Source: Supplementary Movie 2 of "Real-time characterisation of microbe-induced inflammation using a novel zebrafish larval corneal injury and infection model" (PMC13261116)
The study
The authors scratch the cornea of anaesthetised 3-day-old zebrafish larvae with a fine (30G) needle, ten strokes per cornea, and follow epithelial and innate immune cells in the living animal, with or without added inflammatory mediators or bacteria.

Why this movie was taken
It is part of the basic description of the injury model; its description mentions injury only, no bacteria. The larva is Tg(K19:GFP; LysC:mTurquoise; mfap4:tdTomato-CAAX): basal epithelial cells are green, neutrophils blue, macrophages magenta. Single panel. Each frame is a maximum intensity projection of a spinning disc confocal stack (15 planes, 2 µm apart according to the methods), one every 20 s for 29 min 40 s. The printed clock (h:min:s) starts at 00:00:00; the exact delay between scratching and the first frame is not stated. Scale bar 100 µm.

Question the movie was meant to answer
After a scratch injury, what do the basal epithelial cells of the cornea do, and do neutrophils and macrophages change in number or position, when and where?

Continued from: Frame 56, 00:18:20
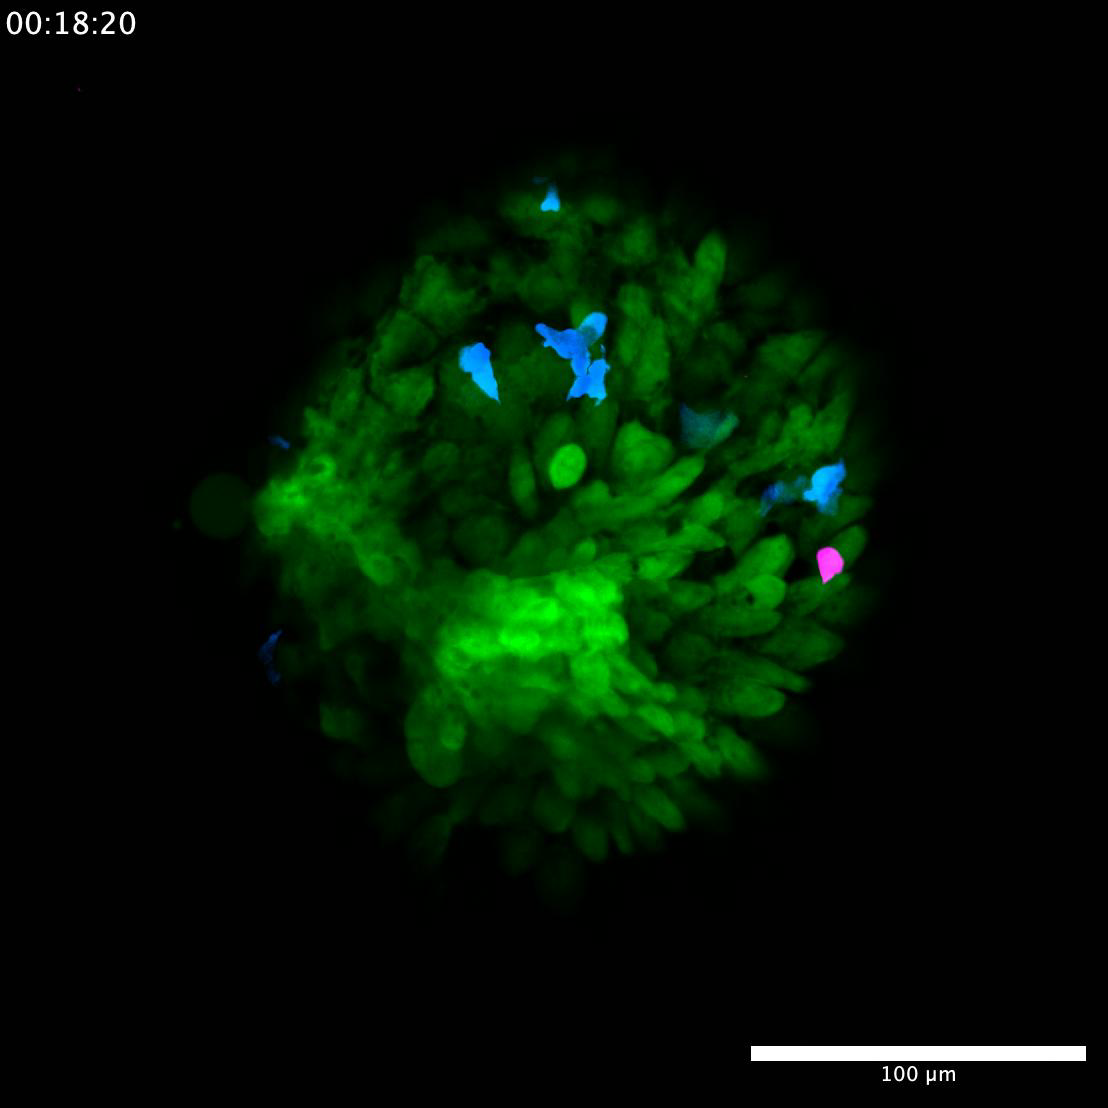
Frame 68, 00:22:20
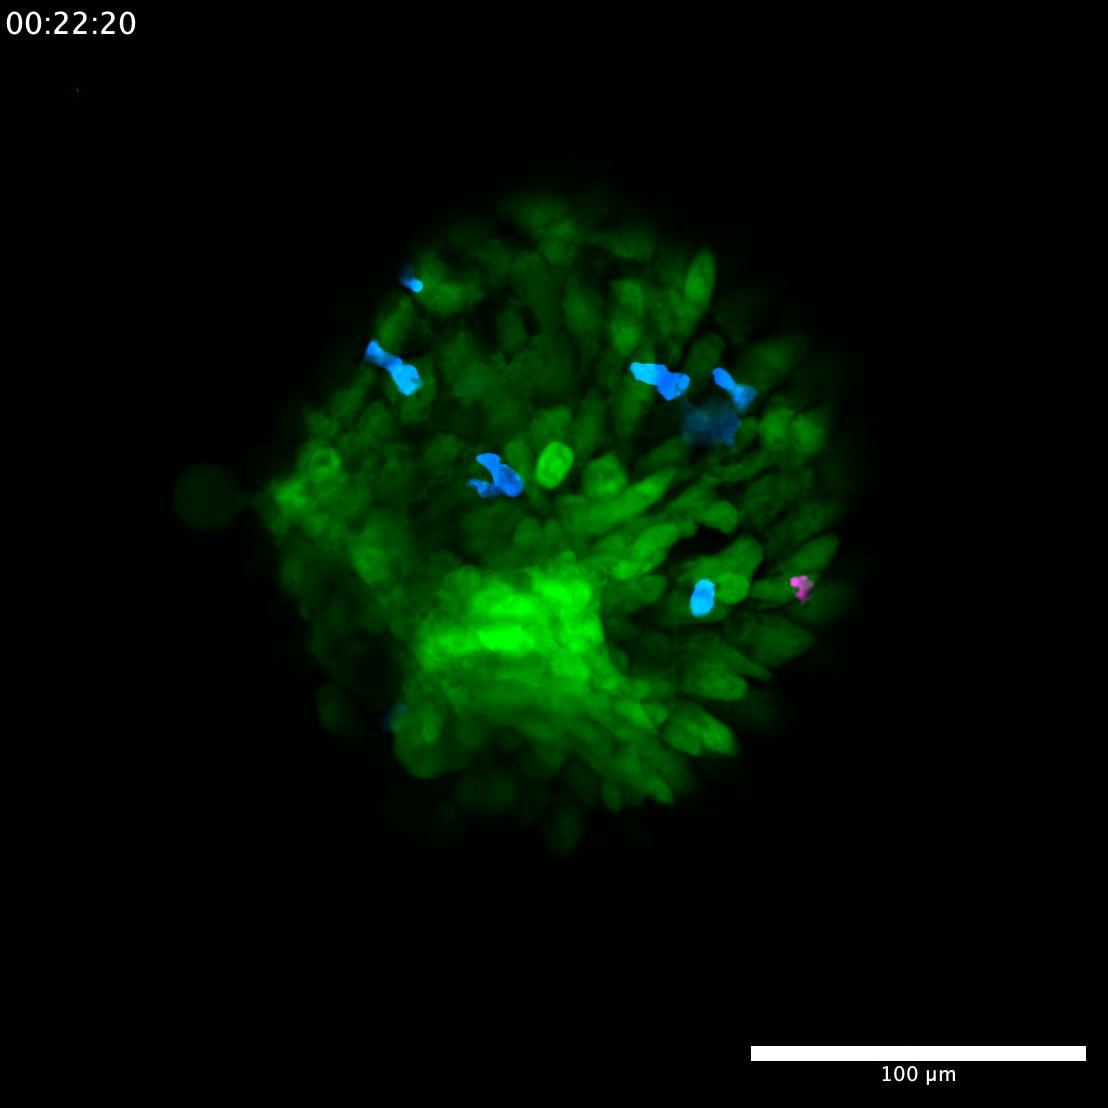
Neutrophils are reversing and dispersing again, so the withdrawal I described was not a lasting retreat. One of the overlapping pair returns to the rounded basal cell by 19:40, wraps its side until about 21:00, then moves off, leaving it whole; its partner peels off toward the macrophage side. Repeated contact could mean a local cue from that cell, but it lies on a busy route and neighbouring positions are met nearly as often, so chance is not excluded. The rounded cell itself lengthens into a capsule from about 21:40, which fits a cell about to divide.

Near the rim, one neutrophil retreats and shrinks from view as another emerges. A dim one curves about 40 µm inward past the outer fold. A macrophage-side neutrophil crawls at least 35 µm inward, then slows; a gap about 16 µm wide shows where it passed, so it may have parted already strained basal contacts or simply used an opening. Another enters from that rim at about 20:00 and crawls about 20 µm to a broad, dim LysC patch, then stretches along its edge. The patch stays nearly fixed, perhaps a deeper or dying cell.

The macrophage vanishes by 19:40 and returns by 21:40, small and irregular, so fragmentation is plausible again. Basal cells still converge by roughly 4–10 µm in 240 s, slower than before.

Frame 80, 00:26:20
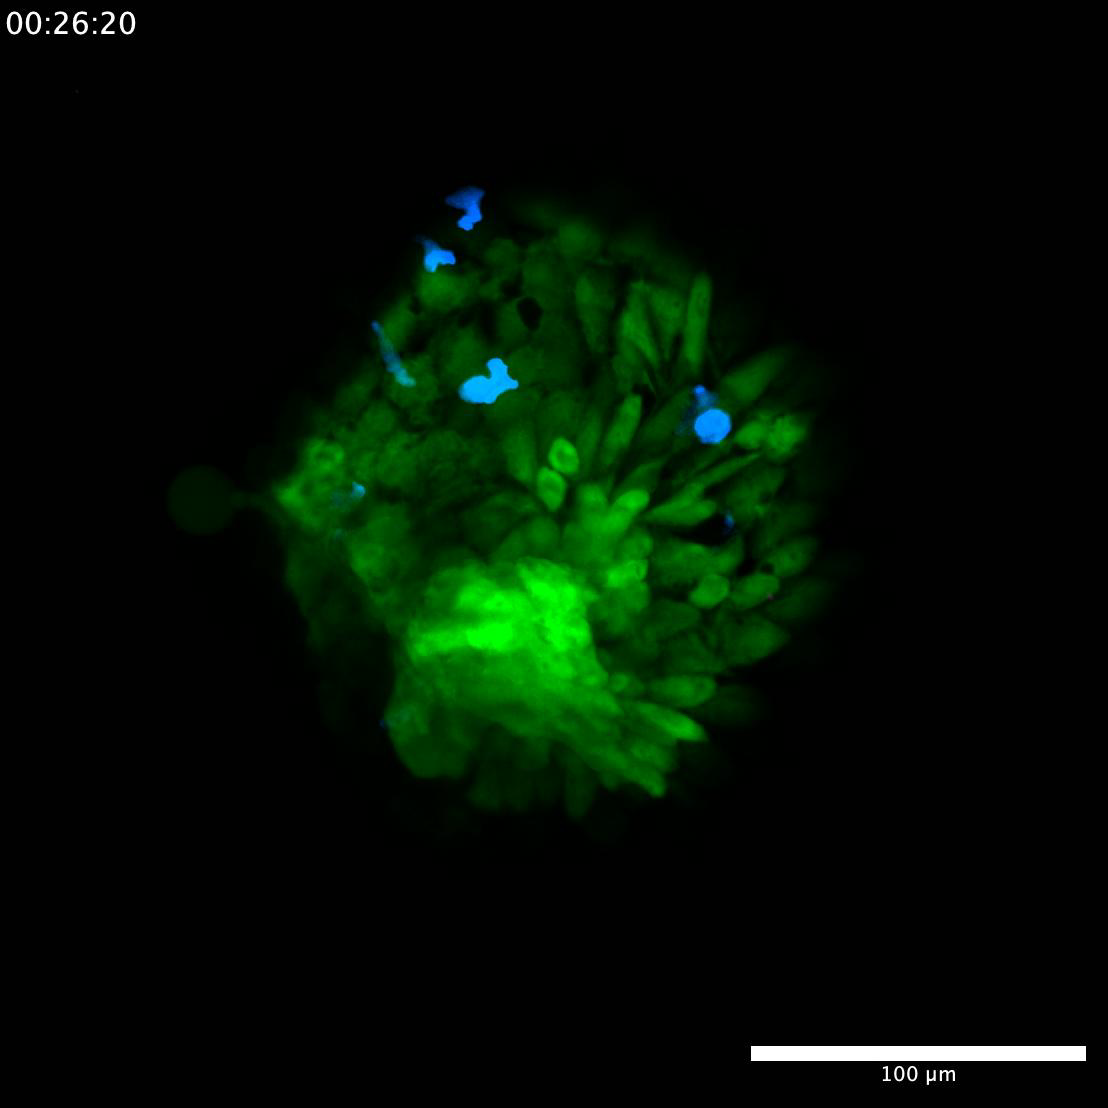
The rounded basal cell was in mitosis. It furrows from about 23:00, is a clear figure-eight by 23:40, then becomes two K19-positive daughters about 10 µm apart, still intact at 26:20. This confirms the division I allowed for when it rounded up about 17 minutes before, and makes damage an unlikely reason for its shape. Neutrophils may simply have been probing or passing a loosened, rounded neighbour. The main gap closed 20 minutes earlier, so this division did not pay for closure.

The neutrophil leaving that cell runs roughly 40 µm toward the outer fold while dimming and breaking into patches, probably sinking. Another crawls about 28 µm inward, then lingers. On the macrophage side, a bright LysC-positive body appears at the lower edge of the dim patch at 22:40, covers it by about 24:00 and then rounds into a ball, while a second neutrophil stays pressed against it. The newcomer may have slid around the patch, or the patch itself, if a deeper neutrophil, may have risen into view; engulfment, fusion and overlap cannot be separated. The other macrophage-side cell fades, while three appear at the opposite rim.

The mfap4-positive body swells with dark hollows, fades, brightens, then vanishes. Rim basal cells still shift about 3–9 µm inward.

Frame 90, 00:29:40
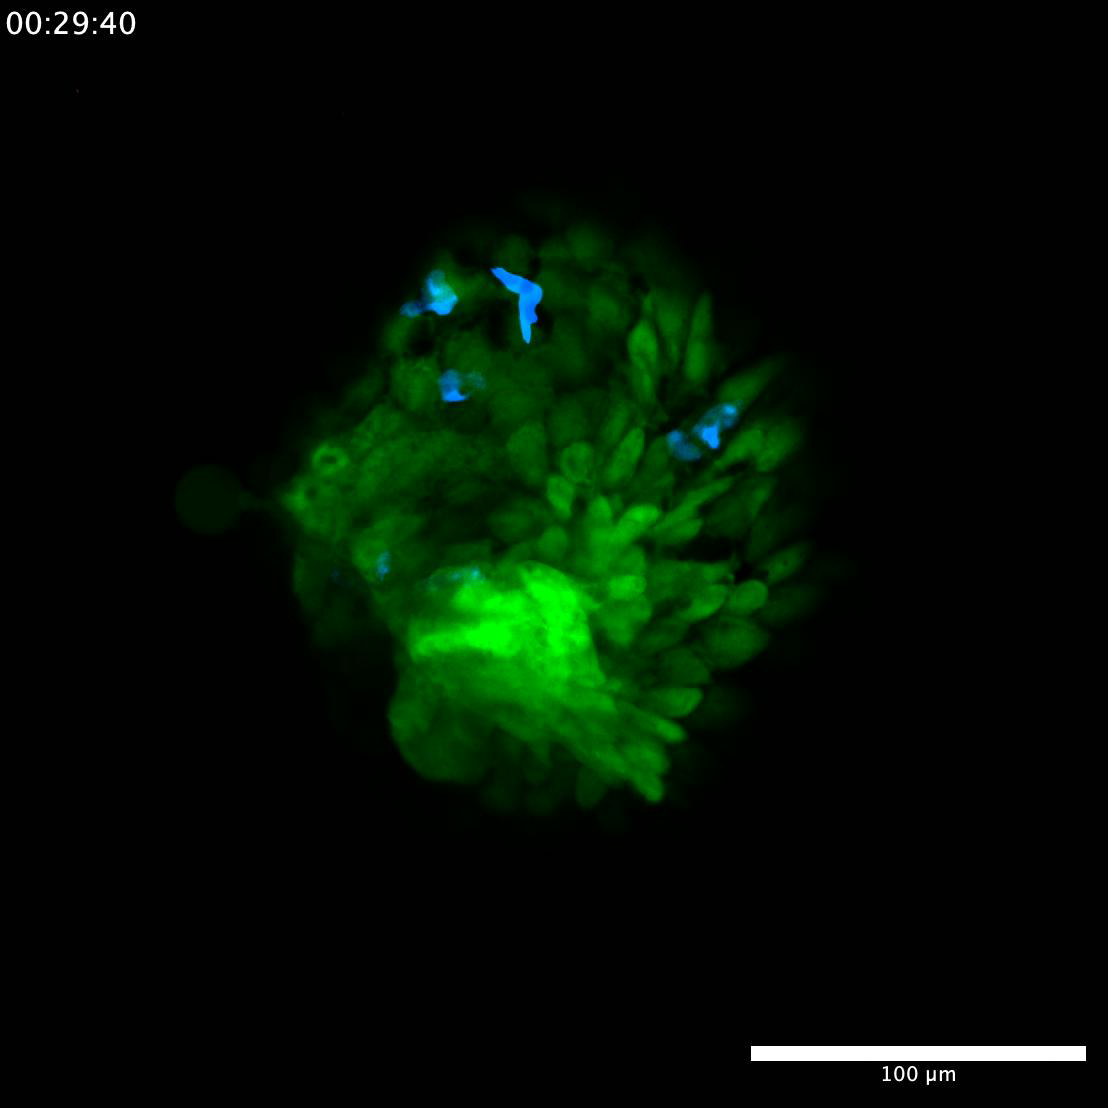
The two daughters of the division are now spreading back into the sheet: both stay whole and shift inward by about 4 µm, and the upper one broadens and dims, as expected when a cell flattens after mitosis.

Neutrophils keep exchanging. A LysC-positive cell, probably the macrophage-side one I reported as fading, surfaces in the gap by 27:00 and crawls about 15–20 µm to the rounded ball. The ball meanwhile turns ragged, and from 28:00 they form one group that brightens, then dims. This could be a tiny cluster drawn to a damaged or dying cell, but overlap in depth is also possible. One opposite-rim neutrophil advances about 29 µm inward, ending bent, while its partner disappears at the rim and another LysC-positive body brightens there from 29:00. The inner one slips about 10 µm rimward and dims. Faint LysC bodies reach the edge of the brightest fold, probably deeper down.

No clear mfap4-positive body remains. Basal cells still creep inward, mostly about 3–7 µm in 200 s. Overall, closure took minutes; neutrophils stayed more numerous in the cornea than at the start but kept turning over without gathering at the seam, and the macrophage signal stayed sparse and intermittent.

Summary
In this larva, basal epithelial cells seal the cornea before leukocytes could contribute much. At 00:00 the K19-positive sheet has an oblong breach of about 140 by 70 µm. Its margins converge to a slit by 02:20 and no gap is discernible by 03:00. Cells all the way to the visible rim move inward at about 10 µm/min, lengthen and separate, so existing cells are redistributed, probably by collective crawling. Inward movement outlasts contact: it slows to roughly 1–2 µm/min but continues to 29:40, piling cells into a bright fold while the visible sheet shrinks from roughly 230 by 300 to 160 by 180 µm. Some rim cells may also have left the imaged depth.

LysC-positive neutrophils rise from one at 00:00 to six by 05:00, almost all in one rim sector. Their earliest inward shift is mostly carriage by the sheet; one clearly outruns it by 04:00. They then fork, reverse, enter and disappear, with about four to seven clear at most times and two further entry sectors from 15:00. One mfap4-positive body, probably a macrophage or part of one, expands into view at about 06:20, barely travels, and comes and goes after 15:00. One rounded basal cell divides by 23:40, long after closure.

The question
The movie answers partly. For basal cells the answer is clear: they converge from all sides, elongate, close the breach within three minutes of imaging (00:00 to 03:00) and keep crowding centrally (05:00 to 29:40). Neutrophils clearly change in number and position: one at 00:00, six at 05:00, reaching the wound's flank by 08:20. Their number within the cornea stays above the starting one, in line with the authors' description of accumulation, but individuals turn over and none gathers at the seam; only faint LysC bodies border the fold at 29:40. Macrophages are poorly resolved: one probable cell, clear at 09:40, absent at 15:40 and 29:40, so the macrophage accumulation the authors describe cannot be seen here. The injury-only larva of Supplementary Movie 4, filmed from 1 h, holds several larger, branched macrophages, so this clip may end before most arrive. One larva, no uninjured control and an unknown delay after scratching leave cause and true onset open.

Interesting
The sheet overshoots: migration continues for over 25 minutes after the edges meet, building a fold. A second larva (Supplementary Movie 1) also closes within about 5 min and then builds a bright central ridge that lasts to 30 min. In larval tail-fin skin, migration stops about 15–20 min after wounding (PMC7721437), so contact may not be the stop signal; a lasting osmotic, electrical or calcium cue could drive it. I am confident of the convergence, unsure of its cause. Isotonic sodium chloride against other isotonic media, calcium imaging and longer recording with deeper stacks would test this.

Neutrophils repeatedly contact a rounded basal cell (06:40 to 09:20, 14:20 to 16:00, 19:40 to 21:00) that later divides intact. Mitotic rounding may loosen contacts or release a cue, but about one in seven nearby positions in the sheet is met as often, so the encounters may be chance. I am confident of the division, but have no real evidence of attraction. A histone reporter, a membrane label and encounter rates around many dividing and non-dividing cells would tell.

A smooth, dim K19-positive ball, about 20 µm across, stands out from the sheet from about 13:40 and appears tethered to it at 29:40. It could be an extruded, swollen cell or a bleb from crowded cells. I am unsure. Membrane, nuclear and death reporters, with separate z-planes, would distinguish these.

